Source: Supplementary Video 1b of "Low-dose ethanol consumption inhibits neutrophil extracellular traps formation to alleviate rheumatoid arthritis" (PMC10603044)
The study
The authors study low-dose ethanol, the gut microbial metabolite acetate and neutrophils in a mouse model of rheumatoid arthritis. In culture they ask whether acetate affects neutrophil extracellular traps (NETs), the DNA-containing webs that neutrophils release.

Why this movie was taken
It is one of a pair of live recordings of dHL-60 cells (human HL-60 cells differentiated with DMSO into neutrophil-like cells). Video 1a shows cells given PMA, a NET inducer; this one shows cells given acetate and PMA. Doses are not stated for the movie; related imaging used 10 mM acetate for 12 h, then 20 nM PMA. Grey is transmitted light; green is Sytox-green, a DNA dye that does not enter intact cells, used here to detect extranuclear DNA. Single panel, 81 frames, 3 min apart, for 4 h; printed clock 12:39:22 to 16:39:22. Magnification is given as ×40; there is no scale bar.

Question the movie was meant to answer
In cells given acetate and PMA, does Sytox-green signal change over 4 h, and if so when, in how many cells and in what form?

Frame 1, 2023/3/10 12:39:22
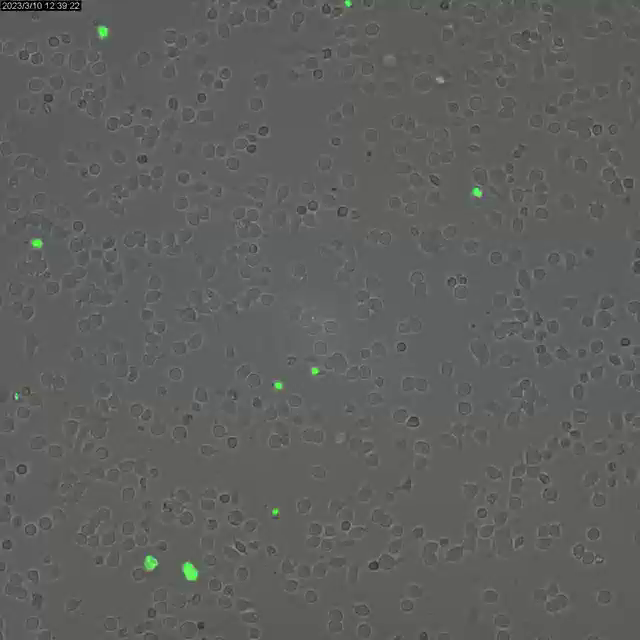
These neutrophil-like cells carry the machinery for an oxidative burst and for NET release. In neutrophils, PMA mimics diacylglycerol and activates protein kinase C, which drives NADPH oxidase to make superoxide. Over the following hours, granule proteases and histone modification can loosen the chromatin until the nuclear envelope and then the plasma membrane give way and DNA spills out. Acetate could act on this route through surface receptors such as FFAR2, or as acetyl-CoA feeding metabolism and histone acetylation; the movie cannot separate these. It can show when DNA becomes accessible to Sytox-green, which an intact membrane keeps out.

At the start, nearly all of the several hundred cells hold that barrier: they are unstained, mostly rounded with crisp edges, some elongated or irregular as if adhering or polarised. Only about ten Sytox-positive objects are present. Most are compact and smaller than a neighbouring intact cell, which fits condensed nuclei of cells already dead, probably from differentiation or handling; two close together are larger, perhaps swollen nuclei or small clumps. None trails a spread or web of DNA. Sytox also stains any leaky dead cell, so these form the baseline against which new, expanding signal must be judged.

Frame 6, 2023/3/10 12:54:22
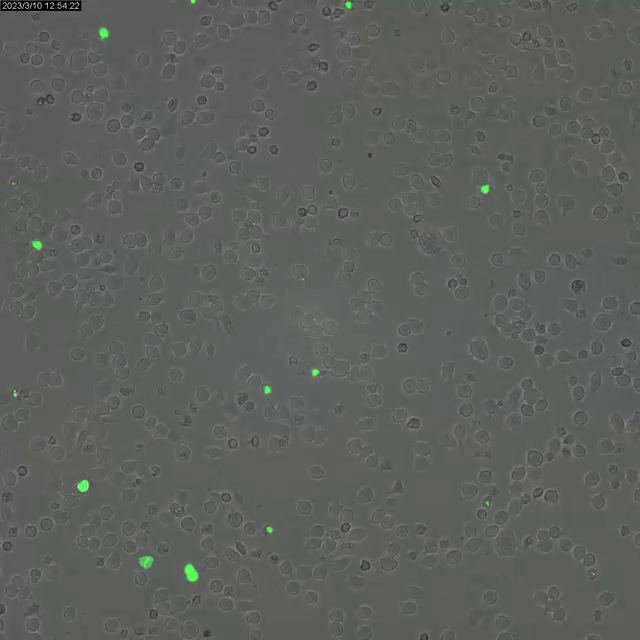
Almost all the cells still keep Sytox-green out 15 minutes into the recording, so PMA signalling, if under way, has not yet opened most plasma membranes. The clearest change is one new round, strongly stained object about as large as a neighbouring intact cell, in the lower left part of the field. It was absent three minutes earlier and is already bright. That abruptness fits a membrane failing all at once and dye flooding decondensed or swollen chromatin, though a dead cell drifting in could look the same. Its smooth, compact outline shows no released web.

A few faint specks and one object at the upper edge have also appeared, probably debris or small dead cells. The original stained bodies have not expanded. Several have shifted, one in the lower centre by more than a cell diameter, as loosely attached dead cells would. In neutrophils, PMA-driven NETs usually take hours, so this single event could be background death.

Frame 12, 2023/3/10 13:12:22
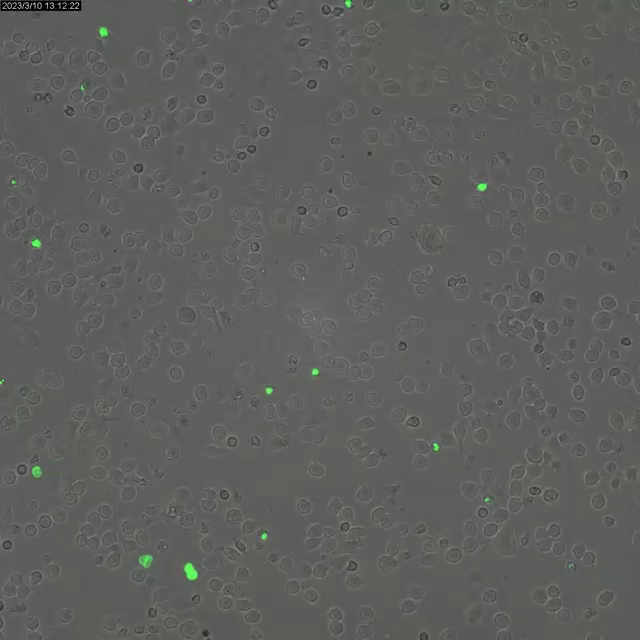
Thirty-three minutes in, the population still holds its membrane barrier: nearly all the dHL-60 cells exclude Sytox-green, and no stained body has spread into a cloud or web. Any PMA-driven burst or chromatin loosening is therefore still hidden from this dye.

The round stained cell that appeared by 12:54 did not stay where it was. Within three minutes it had moved more than a cell diameter and dimmed, then it slowed and came to rest beside unstained neighbours, still compact. This weakens my earlier reading of a membrane failing in place; a loose dead cell drifting in and settling now fits better. Its dimming could be a change in focus or some loss of DNA.

One small, condensed object appears at 13:03 beside rounded cells in the lower right and persists, and a faint speck appears among cells at upper left by 13:12. Both are smaller than an intact cell, so sporadic death or debris is likelier than NET release. The older stained bodies have not expanded.

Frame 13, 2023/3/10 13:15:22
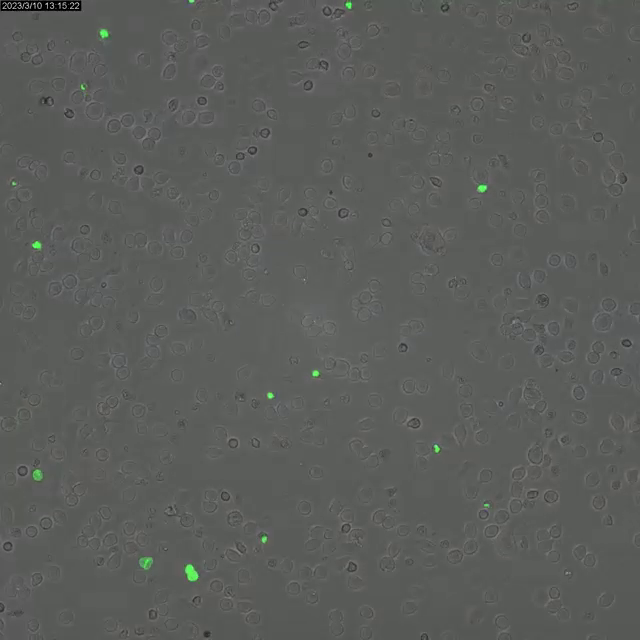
The dHL-60 population did not visibly change over these three minutes. Nearly every cell still excludes Sytox-green at 36 minutes, no new cell has become stained, and no stained body has spread into a cloud or web. If PMA is driving an oxidative burst or loosening chromatin, it has not yet reached the stage of membrane rupture. Many unstained cells have fainter outlines, but this is probably a focus shift and should not be read as flattening or lysis.

The stained bodies still behave like dead remnants. The two large ones keep their size, and the more lobed of them shows a brighter band across it, perhaps a fold or overlap in its chromatin. The small object that appeared at 13:03 keeps its size and stain, so its DNA is neither spreading nor being lost. A few weak signals drop out, one of them because a loose body at the left edge drifts out of the field. Such loss fits moving debris better than NET release, which should add extracellular DNA. The speck among the upper-left cells persists without growing.

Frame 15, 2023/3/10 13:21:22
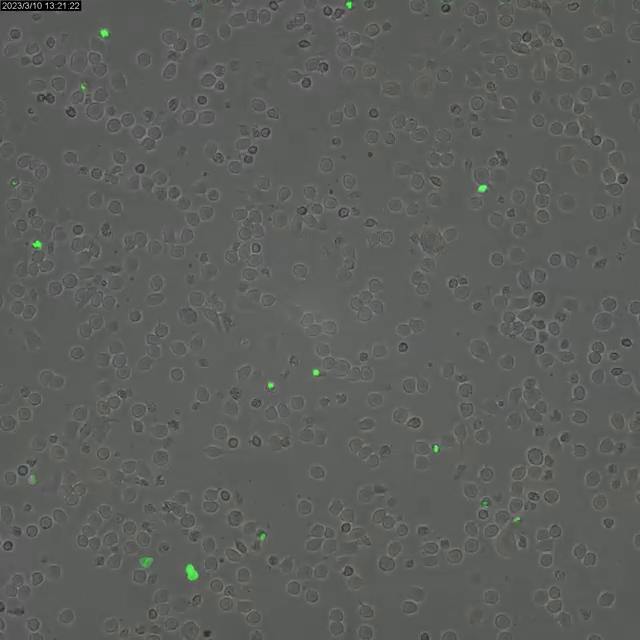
The dHL-60 population still keeps its membranes closed at 42 minutes, with no wave of Sytox entry and no spreading web. The crisp outlines of the unstained cells have returned, so their earlier faintness was indeed focus and not flattening or lysis. Some small, dark, granular bodies among them exclude the dye. They may be shrunken, perhaps apoptotic cells with intact membranes, but the focus change prevents saying they are new.

The rounded stained cell that settled at lower left loses most of its signal over two steps, leaving a pale remnant with a weakly stained edge. Its DNA may be dispersing or being digested, or the loose body may be tilting out of focus. No halo of released DNA surrounds it, and most other stained bodies stay bright, so bleaching alone is unlikely.

One thin stained sliver appears among cells at lower right, while another at the upper edge disappears. This turnover still resembles drifting dead material more than NET release.

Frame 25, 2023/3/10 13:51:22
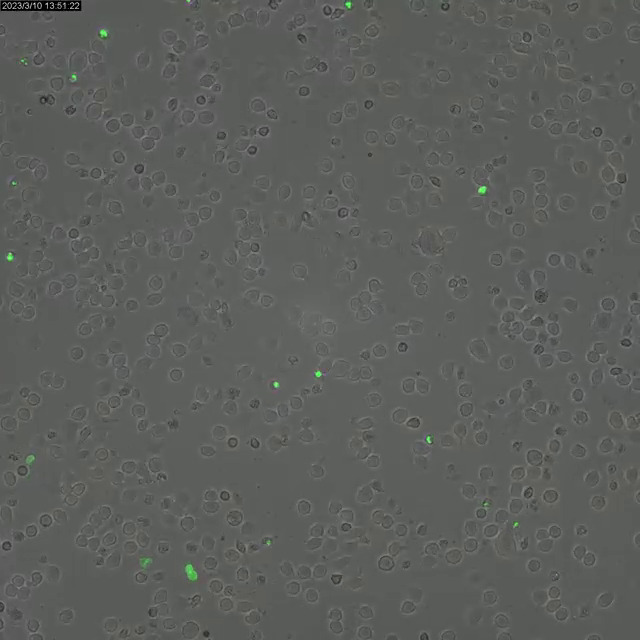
The dHL-60 population still holds its membrane barrier at 72 minutes: the number of Sytox-positive bodies is almost unchanged and none has spread into a cloud or web. A few unstained cells, such as one in a cluster near the centre, now look broader, fainter and granular while neighbours stay crisp. They may be flattening onto the substrate, as PMA can make neutrophils do, or swelling before lysis, but their DNA remains inaccessible to the dye.

Most of the bodies stained from the start have dimmed together over this half hour, typically by about a third. A loss shared across the field fits a drift in focus or bleaching better than each nucleus losing DNA, and it means weak new leaks could now be missed. The pale remnant at lower left regained its stain by 13:27 and kept most of it, so its earlier dimming was probably tilt or focus. The stained body near the left edge moved about two cell diameters, mostly after 13:36, without trailing DNA. It could be drifting, or pushed or carried by live cells.

A scatter of faint specks appeared among upper-left cells by 13:45 and persists, more like nuclear fragments or debris than an expanding NET.

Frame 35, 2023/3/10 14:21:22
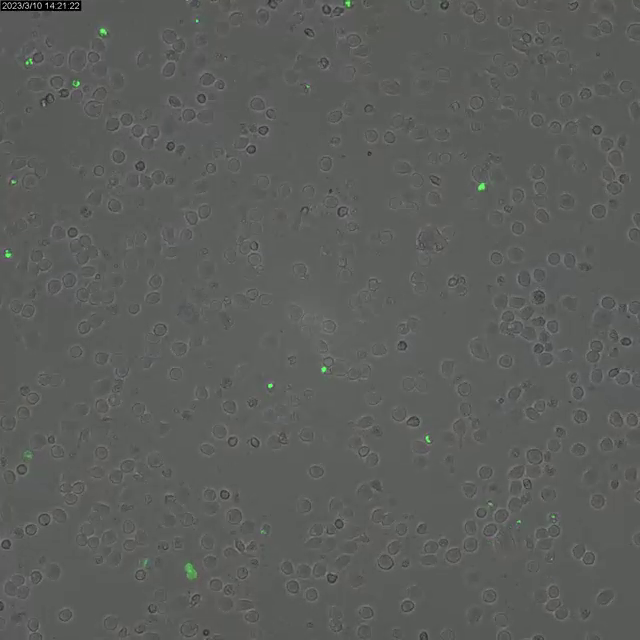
The dHL-60 population still shows no NET-like release at 102 minutes. Nearly every cell excludes Sytox-green, and the stained bodies remain few and compact, with no web or expanding cloud. What may be changing is cell shape: more unstained cells now look broad, faint and granular, including several in the central clusters that were crisp at 13:51, while many neighbours keep sharp edges. Flattening after PMA activation or early swelling could do this, but much of the fading appears late, so a small focus change may contribute.

The older stained bodies keep losing signal. The largest looks paler and more lobed without growing, its large neighbour has lost most of its stain, and the settled lower-left body has faded again. Since most bodies present from the start have dimmed together, focus or bleaching is likelier than DNA loss from each, though digestion of leaked DNA is possible. The upper-left scatter goes the other way and now appears as a brighter, tighter spot, which weakens any reading of it as dispersing chromatin. A few new faint specks, such as one beside rounded lower-right cells, are probably fragments or isolated dying cells.

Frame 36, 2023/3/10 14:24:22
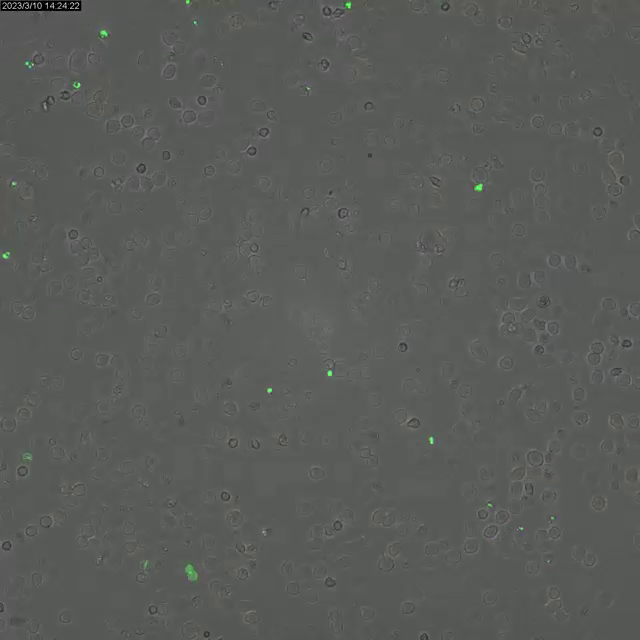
The dHL-60 population shows no NET release over these three minutes: no stained body has expanded into a cloud or web, and no group of cells has newly let Sytox-green in. Most unstained cells lose their outlines together, across the whole field, within one interval. Flattening or lysis would be expected to spread unevenly from cell to cell, so a focus shift like that at 13:15 is likelier, and part of the broad, faint look I noted at 14:21 probably had the same cause. The small, dark, rounded cells stay distinct and still exclude the dye, perhaps because they are denser or sit at a different height.

The compact stained bodies shift by less than a cell diameter, and the crescent-shaped one beside a pale cell now looks short and upright, as a loose dead nucleus would when turning. A lower-centre body that has been stained since the start, and is now a small granular remnant, keeps only a pale spot. It has not drifted away, so its DNA signal has weakened below clear detection while the dead cell itself persists.

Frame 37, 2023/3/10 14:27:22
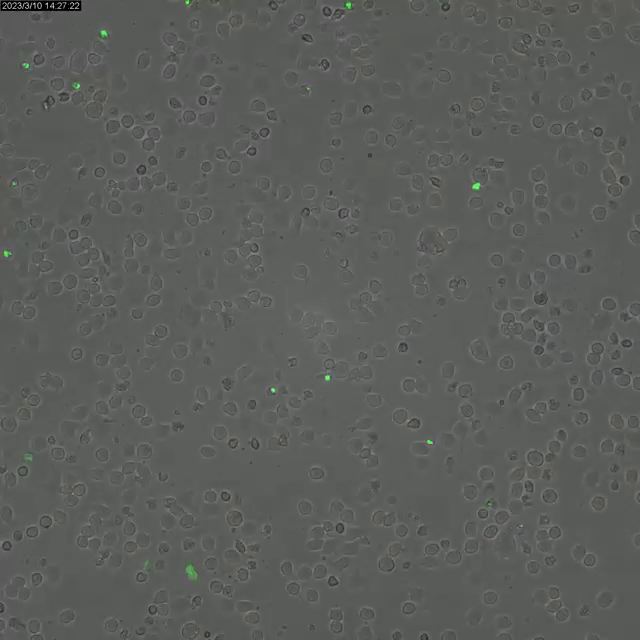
The dHL-60 population is still intact at 108 minutes: several hundred cells regain defined outlines within one interval, and nearly all exclude Sytox-green. Lysed or fully flattened cells would not recover together like this, so the loss of outlines at 14:24 was focus, and most of the broad, faint look at 14:21 probably was too. Some cells do remain broad, pale or elongated beside rounded neighbours, so PMA-driven spreading in a minority is still possible. Small, dark, granular cells also persist unstained, perhaps shrunken but with closed membranes.

No stained body has become a web. The largest has a slightly softer edge without real growth, which the refocus could explain. One compact body near the centre now sits on a small dark remnant, as a condensed nucleus in a dead cell would. The crescent-shaped one has turned flat again beside its pale neighbour, and several faint specks have lost their signal, consistent with loose debris.

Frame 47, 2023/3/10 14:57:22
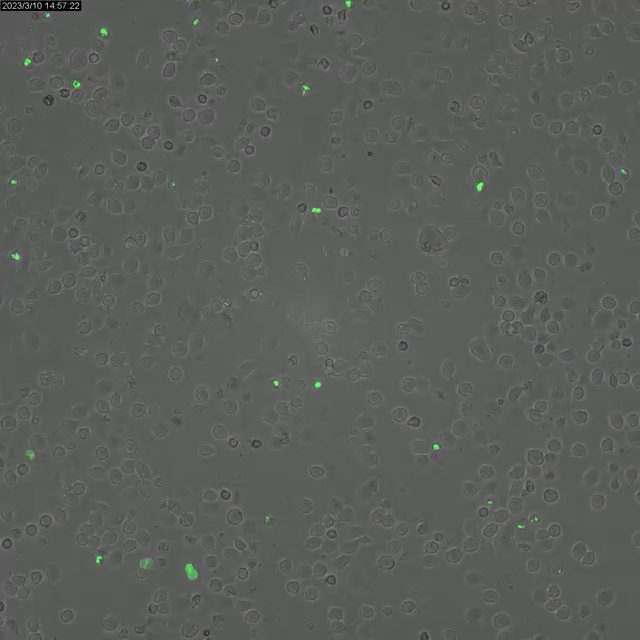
The dHL-60 population still shows no web-like DNA release at 138 minutes, but single cells have begun to let Sytox-green in where they sit. A small, dark, rounded cell at the right edge, unstained since early in the recording, turns granular after 14:39 and has a bright compact spot inside it by 14:57. A similar dark cell at lower left stains by 14:39 and keeps a crescent-like signal. Shrinkage and granularity before dye entry fit apoptosis followed by membrane failure. A bright, two-lobed body beside a dark, unstained cell above the centre also appears by 14:39, beginning where a small granular body lay, and turns without spreading, as a lobed or fragmented nucleus would.

Other gains are less secure. The large body beside the largest stained one was already stained at the start and had almost faded, so its return is recovery and not a new death. Several small lower-right spots brighten when live-cell outlines soften and fade when they sharpen, so focus inflates the count. Some specks I earlier treated as drifting debris were therefore probably fixed objects crossing the focal plane.

Nearly all cells still exclude the dye, so this remains scattered death without a PMA-driven wave.

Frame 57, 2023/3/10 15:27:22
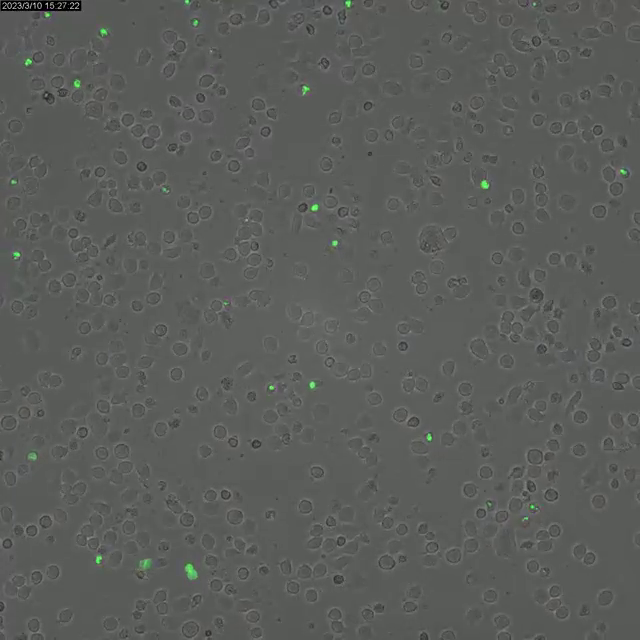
The dHL-60 population still holds its membrane barrier at 168 minutes, with one convincing new Sytox-positive body and no web. It appears by 15:03 in the upper centre, where a small rounded body with a pale interior lay at 14:54. It is faint at first, then brightens and stays as a compact spot smaller than an intact cell, so a dying cell has probably lost its membrane seal and exposed condensed DNA. The paleness beforehand may have been slight dye entry, so the start of leakage is uncertain. Late leakage after apoptosis explains this better than NET release, which should decondense and spread chromatin.

Two weaker spots, one toward the upper left and one left of centre, flicker between 15:12 and 15:27 and may be further early leaks; the upper-left one lies in a small, dark, granular body. The two-lobed body now looks single and rounded, and a body lower down briefly resolves into separate dots before looking compact again, as fragmented nuclei would when turning. Several lower-right spots weaken as cell outlines sharpen, again a focus effect. Many crumpled, granular cells still exclude the dye.

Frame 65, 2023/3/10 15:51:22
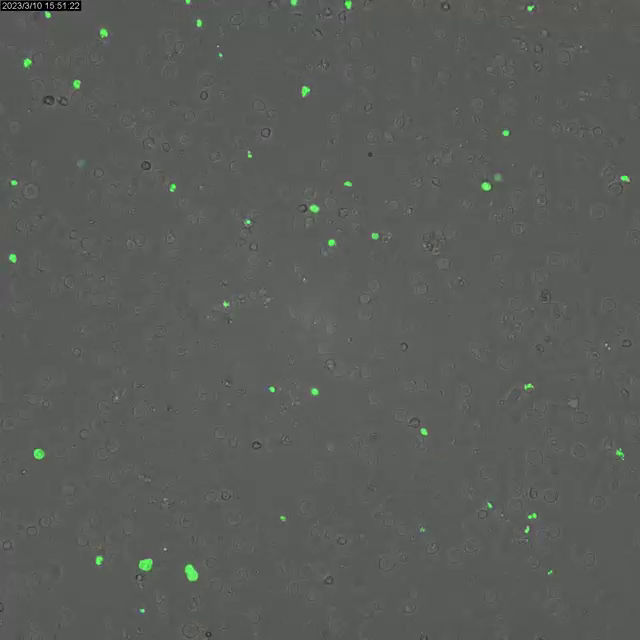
Membrane failure is becoming more frequent in the dHL-60 population at 192 minutes, though it remains scattered. Sytox-positive bodies rise from roughly 25 to 40, with about eight appearing at 15:33. At that step almost all the older bodies brighten together, so a focus or brightness change helped reveal them and their true onset may be earlier. Most persist while intact cells have crisp outlines. The clearest is a crumpled, dark, granular body on the right that stayed unstained through 15:27, and a small rounded cell in the upper right develops a pale interior before it stains. Both support my guess that such cells are dying behind initially closed membranes. A lower-centre granular body that also lights up was stained at the start, so it is an old death becoming visible again.

Most new signals are dots or small clusters, as condensed or fragmented nuclei would look. Two others, beside a bright body in the upper right and among upper-left cells, emerge as pale, diffuse, rounded patches by 15:51, which could be uncondensed nuclei filling with dye. None spreads into a web. Most cells still exclude Sytox-green; whether PMA, acetate or prolonged culture drives these deaths cannot be told from this movie alone.

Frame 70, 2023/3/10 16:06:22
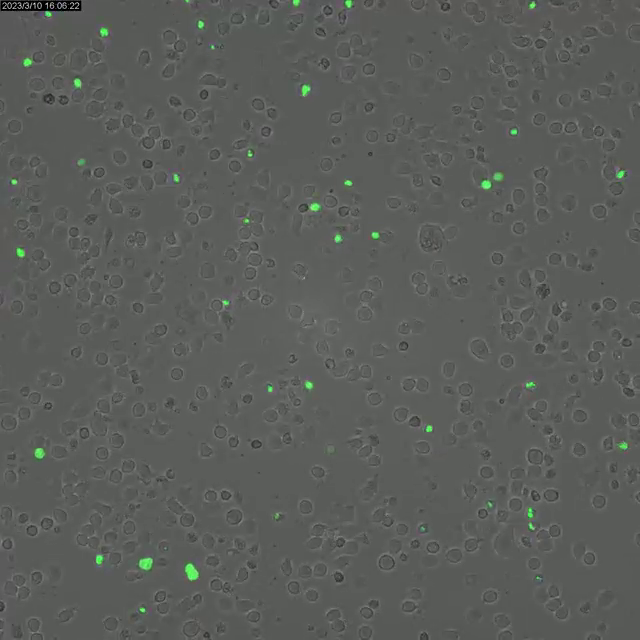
The dHL-60 population keeps most of its membranes closed at 207 minutes, and the rise in membrane failure has levelled off for now. As the intact cells regain crisp outlines, roughly 40 Sytox-positive bodies remain, so most of those seen at 15:51 were real; only a few small ones, mostly at lower right, dim.

The change is in nuclei that stain gradually. The two diffuse bodies first seen by 15:51, in the upper right and among upper-left cells, become steadily brighter while keeping rounded outlines. A third, below the centre, is a pale spot before 16:03 and takes a weak stain at 16:03 and 16:06. Gradual filling fits slow leakage through a failing membrane, with chromatin less condensed than in the compact dots, but an out-of-focus floating body could look similar. Elsewhere, stained bodies shift by up to about a cell diameter without trailing DNA, and none becomes a web.

A very large, granular cell right of centre still excludes the dye. It may have engulfed debris or be a macrophage-like cell, since PMA can drive undifferentiated HL-60 cells that way, though a tight clump remains possible.

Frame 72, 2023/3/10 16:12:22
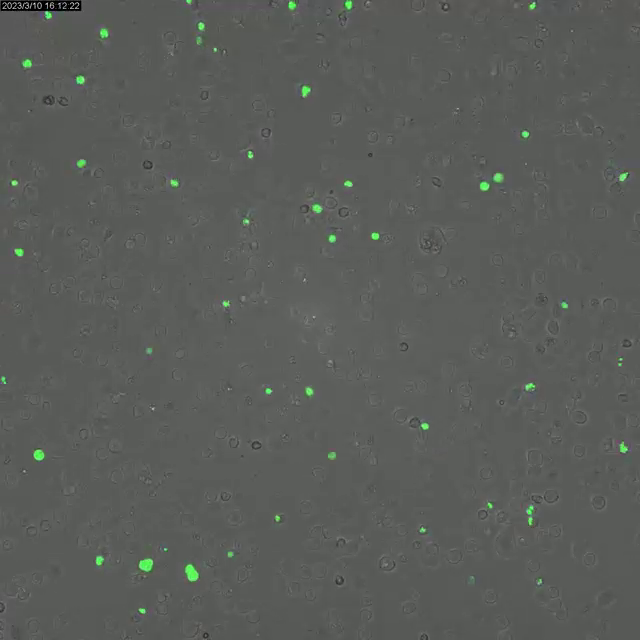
Membrane failure picks up again in the dHL-60 population at 213 minutes, so the levelling off I noted at 16:06 was brief. Four small Sytox-positive bodies appear by 16:09, while intact neighbours still have crisp outlines, and brighten by 16:12. One lies at the left edge, one among the left-centre cells and one in the lower left. The fourth lights up where a small pale body lay among crumpled cells at right, probably a dying cell losing its seal.

The pale body below the centre stains more strongly at each step, which supports progressive leakage over a passing float. Its last rise is less certain because focus shifts at 16:12, when the intact cells' outlines fade together. Other new signals seen only then, such as a pair of dots at far right, are also provisional.

Stained bodies now number about 50. Most are compact or fragmented and a few are rounded and diffuse, but none is web-like, so scattered late death still fits better than released NETs.

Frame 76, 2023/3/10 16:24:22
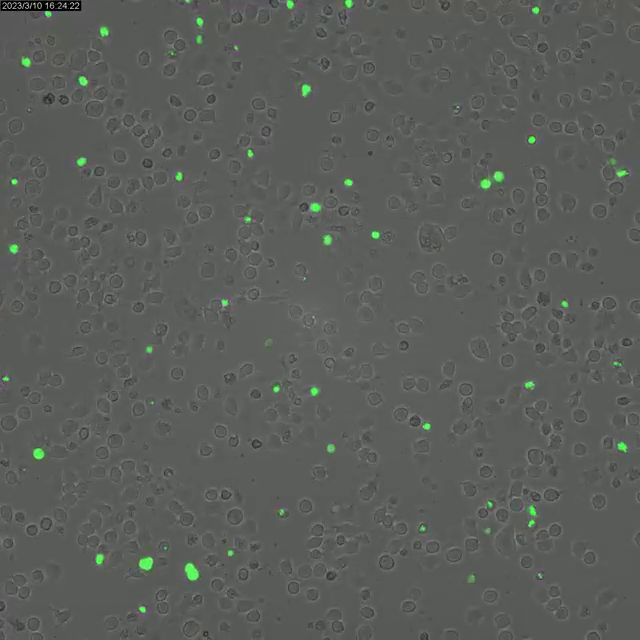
The dHL-60 population keeps most of its membranes closed at 225 minutes, and small leaks continue without any web-like release. Intact cells regain crisp outlines by 16:21, and nearly all the stained bodies remain, so the additions at 16:12 were mostly real. The far-right pair of dots also persists, although dimmer and closer together, as nuclear fragments turning might look.

A few weak signals join them, including a small spot near the upper-left cells and another among lower-right cells, both present by 16:21. A pale, ring-like body left of centre appears only at 16:24, so it may be an early leak or a passing remnant. Among the lower-right cells, a speckled body stains more evenly, consistent with better dye access.

One compact body near the centre becomes slightly broader and softer by 16:21. Chromatin swelling is possible, but it also shifts, so turning could explain this. The pale body below the centre stays pale and has stopped brightening, and the large granular cell still excludes Sytox-green.

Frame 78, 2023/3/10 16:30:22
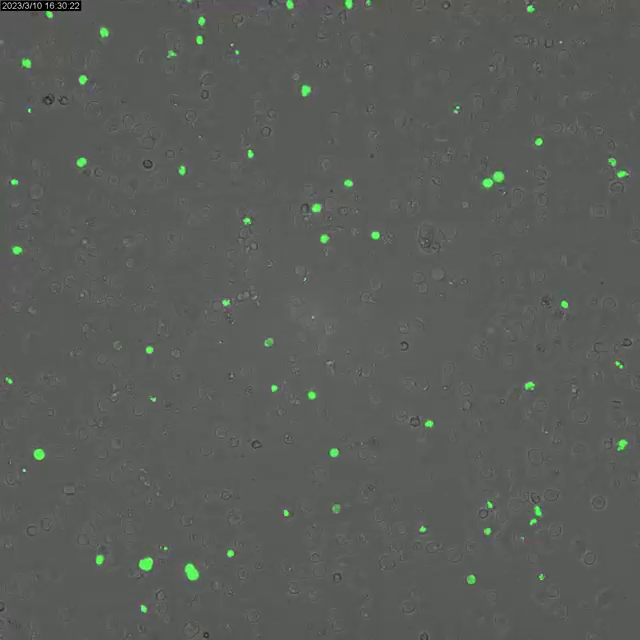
Individual dHL-60 cells keep losing their membrane seal at 231 minutes, still without a collective wave or a web. In the lower centre, a rounded body that looked merely pale at 16:24 stains faintly by 16:27, while neighbouring outlines are crisp, and more strongly by 16:30. The earlier paleness may already have been a trace of dye, so leakage probably began a little before the stain became obvious. Its signal is more diffuse than that of the condensed dots, so some chromatin loosening is possible, but nothing extends beyond its rounded outline.

The pale body below the centre brightens again by 16:27, so its leakage had paused but not ended. The ring-like body left of centre persists and fills in, making a passing remnant less likely. Gradual, rounded staining is therefore becoming a second common form beside the compact dots. Further brightening of these and many small bodies at 16:30 coincides with a focus shift that fades the intact cells together, so a faint new ring farther left and several specks remain provisional.

